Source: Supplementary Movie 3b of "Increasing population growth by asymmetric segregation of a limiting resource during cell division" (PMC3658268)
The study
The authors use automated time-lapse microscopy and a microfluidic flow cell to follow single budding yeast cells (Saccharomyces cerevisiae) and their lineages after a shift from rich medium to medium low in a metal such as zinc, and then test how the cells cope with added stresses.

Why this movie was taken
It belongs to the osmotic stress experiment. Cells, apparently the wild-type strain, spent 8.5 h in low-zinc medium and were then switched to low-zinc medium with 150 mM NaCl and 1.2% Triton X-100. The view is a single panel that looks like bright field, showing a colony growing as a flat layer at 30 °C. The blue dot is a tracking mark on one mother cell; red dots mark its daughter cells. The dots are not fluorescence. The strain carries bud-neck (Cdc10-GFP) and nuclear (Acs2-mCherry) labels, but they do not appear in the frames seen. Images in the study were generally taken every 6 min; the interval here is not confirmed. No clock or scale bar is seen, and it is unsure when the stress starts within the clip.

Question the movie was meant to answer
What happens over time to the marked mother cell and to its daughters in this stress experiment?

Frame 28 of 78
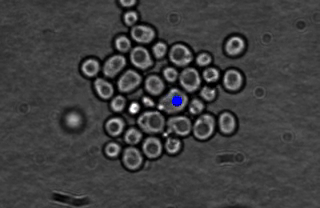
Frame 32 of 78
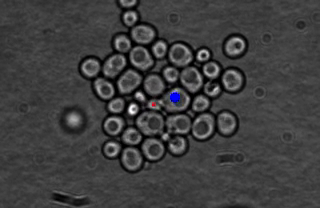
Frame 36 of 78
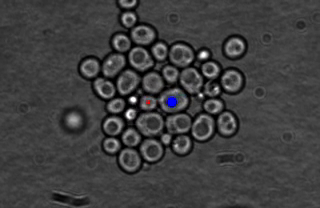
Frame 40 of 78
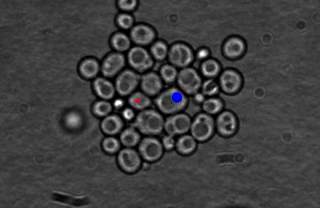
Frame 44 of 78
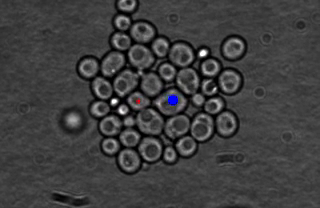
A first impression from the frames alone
Third daughter survives and buds, unlike both earlier sisters. Frames show her emerging around frames 27 to 31, enlarging beside the remnants, staying intact and bearing a small bud by about frame 71 to 73. She shares mother, position and medium with the dead sisters, so daughter status alone does not fix fate. Inference: she was formed after growth resumed, so her membrane, glycerol level or gene expression may already have been adapted. Chance, or different inherited zinc, would look the same.

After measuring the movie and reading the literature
Third daughter survives; fate of her bud unclear
In this salt-and-detergent stress movie one of three marked yeast daughters stays intact and starts a bud while her two older sisters collapse, but most daughters survive this stress anyway, two unmarked daughters of about the dead sister's age also survived, and nothing here shows why this one lived.

The test this finding needs, daughters sorted by bud emergence before and after a known stress onset, cannot be run here: the onset is unmarked, most cells are unlabelled, and Movie 3a, the other movie of this stress, shows no new buds in sampled frames. The weak version did not favour the claim: 5 of about 34 cells present at frame 20 were lost against 0 of 7 buds from frames 27-52, p = 0.57, with less observation time for the later group.

What is seen is sound. Of three marked daughters of one mother, D1 collapses at frame 23 after at least 22 frames of growth, and D2 collapses at frame 21. D3 appears as a bud at frame 27, separates at about frames 36-38, enlarges, and is intact at frame 78. She bears a bud from frames 65-66, about six frames earlier than first reported; its parentage is likely, with a small margin over one neighbour.

The fate of that bud is open. Its outline levels off at about frame 72 by one method and grows slowly by the other, it brightens, and it looks split in the last frame. But 4 of 6 other buds also brightened over the same frames without collapsing, so only the possible stall and one final frame point to failure.

Why D3 lived is untested. Her bud emerged just after a colony-wide brightening that peaks at frames 17-21 while debris contrast stays constant; both sisters died at that peak, which favours a shared trigger she missed. Against a simple before-and-after rule, two unmarked buds as old as D2 lived to the end when followed by eye, and three of the five losses come after frame 27. Size does not separate them either: D1 died at about the size D3 had at frames 37-43.

The source paper makes D3's survival ordinary: about 30% of daughters imploded, so about 70% did not. Its caption for this movie, that the daughters die immediately, fits two of three marked daughters in outcome and not D1 in timing. The paper also says daughters born in low zinc do not divide; D3's bud is one possible exception, without a completed division. Nearest known work is the source paper itself; the other papers opened, on shrinkage at death and on periodic osmotic stress, do not address it.

Best reading: ordinary variation among daughters, about 65%, with adaptation before birth a live but unproven rival at about 25%.

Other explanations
1. Adaptation before D3 formed, about 25%. For: D3's bud emerges at f27, after the f17-21 brightness peak; 7 of 7 buds from f27-52 intact. Against: p = 0.57; 2 coeval siblings of D2 survived; 3 of 5 losses fall after f27; no stress or Hog1 marker.

2. Different inherited zinc or vacuole as main cause, about 10%. The paper ties small vacuoles to daughter arrest and D3 later shows a vacuole, but D1 showed one before she died. No zinc signal to test.

3. Size protects: unlikely. D1 died at about D3's f37-43 size.

4. Wrong identity: below 5% for D3; about 15% for her bud's parentage, given the small margin in a check.

5. Focus artefact: rejected for the collapses by steady debris contrast.

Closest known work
PMC3658268 (opened): nearest; same movie and condition, partial daughter death. Left over as new: one marked daughter that survives and starts a bud, not described in the passages read.
PMC8689514 (opened, passages): yeast shrink on death in stationary phase, with strain-specific size dependence; like the compact remnants, but no lineage timing and no salt.
PMC10990491 (opened; words daughter, newborn, survival of gave no match): survival under periodic osmotic stress depends on glucose.
PMC6244294 (abstract only): stress-resistant states passed to progeny after starvation or meiosis.
PMC6627694 (abstract only): single-cell memory of hyperosmotic pulses by promoter reporter, not survival by birth time.

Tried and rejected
Brightness as a sign that D3's bud is dying: rejected as specific, since 4 of 6 other buds also brightened late. Dating the stress: brightness peaks at f17-21 and rises again from about f72, so onset cannot be fixed. Birth-time comparison: p = 0.57 (rougher counts in a check gave 1.0, 0.55 and 0.33). Movie 3a as a repeat: no new buds in sampled frames. Movie 1 as a budding control: labels hide cells. Measurement failures: whole-colony segmentation missed many cells; outlines jitter by tens of px; the D3 track in a check was lost after f36; the D1 track in a check jumps to another cell after about f48; the first coeval bud's automatic track in a check drifts. Late bright bodies at the left edge are D1 and D2's remnants, not new deaths.

